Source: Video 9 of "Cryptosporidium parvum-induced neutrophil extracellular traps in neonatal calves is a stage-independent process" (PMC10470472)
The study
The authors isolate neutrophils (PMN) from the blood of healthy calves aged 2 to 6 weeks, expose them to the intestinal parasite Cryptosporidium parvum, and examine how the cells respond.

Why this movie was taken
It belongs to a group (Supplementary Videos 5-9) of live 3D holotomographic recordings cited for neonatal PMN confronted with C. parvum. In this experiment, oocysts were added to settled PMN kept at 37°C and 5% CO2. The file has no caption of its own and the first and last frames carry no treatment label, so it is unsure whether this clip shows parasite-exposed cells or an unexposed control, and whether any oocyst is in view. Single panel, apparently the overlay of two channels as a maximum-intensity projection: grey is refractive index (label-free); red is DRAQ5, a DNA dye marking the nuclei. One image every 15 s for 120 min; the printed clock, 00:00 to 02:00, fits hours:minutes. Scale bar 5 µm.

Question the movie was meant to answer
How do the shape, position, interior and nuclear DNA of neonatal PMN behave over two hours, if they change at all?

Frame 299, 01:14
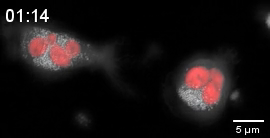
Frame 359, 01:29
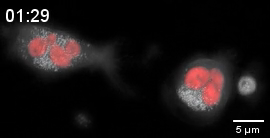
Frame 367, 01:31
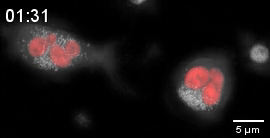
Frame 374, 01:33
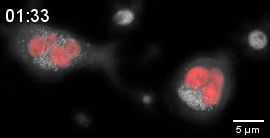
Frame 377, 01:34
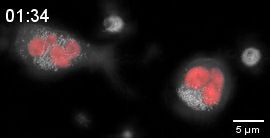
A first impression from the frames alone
A smooth dome rises for nearly an hour above a stationary nucleus, within a faint margin that was already there. No sharp arc is visible above the nucleus at 01:01. One is present at 01:05, and it keeps rising to 02:00. Judged by eye against the scale bar, the gap between nucleus and dome edge goes from about 1 to about 2 µm, while the top of the nucleus stays put and the granules do not enter. The dome edge lies inside a fuzzy halo that existed earlier, so a thicker layer of granule-free cytoplasm may be advancing over an older thin lamella, which differs from a new protrusion. From other work, ordinary blebs expand within seconds to a minute and then retract, and ruffles turn over in tens of seconds as these cells did at the start. This structure is far slower and does not retract. It begins before the 3 µm bodies are in full view (about 01:17), so their close passes cannot have triggered it. Slow swelling, local cortex weakening or a slow lamella remain possible.

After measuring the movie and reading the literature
Smooth bulges grow slowly on settled neutrophils
In one recording of parasite-exposed calf neutrophils, three of the four cells wholly in view slowly built a smooth, nearly granule-free bulge on one side during the second hour, far more slowly than an ordinary bleb, but whether the cells took up water or only shifted their contents was not tested.

The smooth arc above the three-lobed nucleus is real. Its edge moves from y=60.5 at 60 min to y=53.5 at 120 min, about 1.1 µm, while the top of the nucleus stays at y=68. It moves at about 0.01 µm/min, later about 0.03 µm/min, and does not retract. Static specks keep their level and sharpness.

Its onset was misread. A softer edge stands there from about 20 min, after ruffling fades, and is nearly still until 60 min. The halo outside was indeed older and hardly moves.

Video 9 is an unscaled crop of Video 8. Three of four cells wholly in view there build such a bulge, each toward a different side; the fourth shows at most a small local one. This is one recording, so the count is cells in one field, not replicates.

The decisive test, volume or dry mass, cannot be done on a maximum projection. The substitute, footprint at several grey levels, gave a split answer. The upper right and left cells grow 6 to 24% at levels 15 to 45, though not consistently at level 60. The cell of the finding grows 6.7% at level 45 but not at its outer margin (-2.0% and -0.2%). The right cell does not grow. Summed signal is almost unchanged. Slow, uneven swelling with diluted cytoplasm is my slight preference overall (45%), but redistribution inside a fixed margin (40%) fits the named cell better, and that is close to the reader's proposal. An ordinary bleb is too fast. A lamella is unlikely, but no actin label tests it.

Nuclei give no support to a common driver: areas change by about -5%, +13%, +3% and +23%, the largest in the cell with least bulging.

The cause is untested. The field was exposed to oocysts (Figure 2), and also imaged every 15 s for two hours with DRAQ5. There is no unexposed time-lapse. Bright bodies were in the wider field by frames 60-120, so timing does not clear the parasite.

Figure 2A shows the end state without comment; the text describes only early movements, and Image_1 is metabolic data. The nearest paper opened, PMC7649812, reports bubbling and late cytoplasmic expansion in bovine neutrophils with trypanosomes. What is added is a measured slow time course and its one-sidedness in three cells. It remains a modest, uncontrolled new case. RI-stack volume and dry mass with a dead-cell dye, in exposed, unexposed and low-light cells, would decide.

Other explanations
1. Redistribution or thickening of existing cytoplasm, including the reader's thicker layer advancing inside an older thin margin: about 40%, and the better fit for the named cell. For: fixed outer footprint, fixed halo, near-constant summed level. Against: upper right and left cells also grow at outer levels; no clear withdrawal on the opposite side of the upper right cell.
2. New actin-driven lamella: about 7%. Against: smooth convex arc, no ruffles. No actin label, so untested.
3. Ordinary fast bleb: about 2%. Against: tens of minutes without retraction.
4. Focus, threshold or reconstruction artefact: about 6%. Against: constant specks, directions differ between cells. For: the apparent onset is a sharpening of an older edge, and footprint growth depends on threshold in this cell.
Possible causes, not separated: oocysts or soluble products, light plus DRAQ5, ageing in vitro, early NET-type or dying-cell change. The reader's exclusion of the parasite by timing is weak: bright bodies are in the wider field by frames 60-120.

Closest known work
Nearest: PMC7649812 (opened), same technique, bovine PMN with T. brucei: membrane 'protrusion and bubbling', cytoplasmic expansion after 154 min, nuclear expansion and lysis. Left as new: the edge time course, the one-sided smooth zone and the calf/Cryptosporidium setting.
PMC11219036 (opened): human neutrophils lose 5-8% volume, then reach +15% by 20 min after chemoattractant. Same: swelling after activation, if swelling it is. Differs: faster, real volumes, motile cells.
PMC10317692 (opened): same method with Besnoitia, early activation and vital NETs; no slow bulge in passages read.
PMC10579820, PMC5423591, PMC12963355 (opened): no match in passages read.
PMC7132277 (NETosis by cytoskeleton disassembly) could not be opened. PMC13083957 (bleb expansion), PMC3513597 (oncosis): abstracts only.

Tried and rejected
Onset at 01:05: rejected. Stage drift: rejected. One-cell event: rejected (3 of 4). Swelling proved by footprint: withdrawn for the named cell after the threshold sweep. My first figures of +24.5, +19.3, +8.6 and +1.4% were for a single level, 45, and a single pair of times. The right cell serves as a largely negative case: -1.6% at level 45 and -5.0 to -1.6% at levels 15-45, though it gains 0.89 µm in one sector.
Nuclei: at each cell's own half-maximum, 30 to 119 min, upper right 736 to 700, left 724 to 816, this cell 768 to 792, right 616 to 760 px. So a general 'no nuclear enlargement' is rejected; the right nucleus enlarges most without a large bulge, which argues against linking the two.
Per-ray tracking is noisy near tails (left cell -1.53 µm at angle 0, 30-60 min); passing bodies corrupt some values (66.75 at 85 min; left level-15 area 5671).

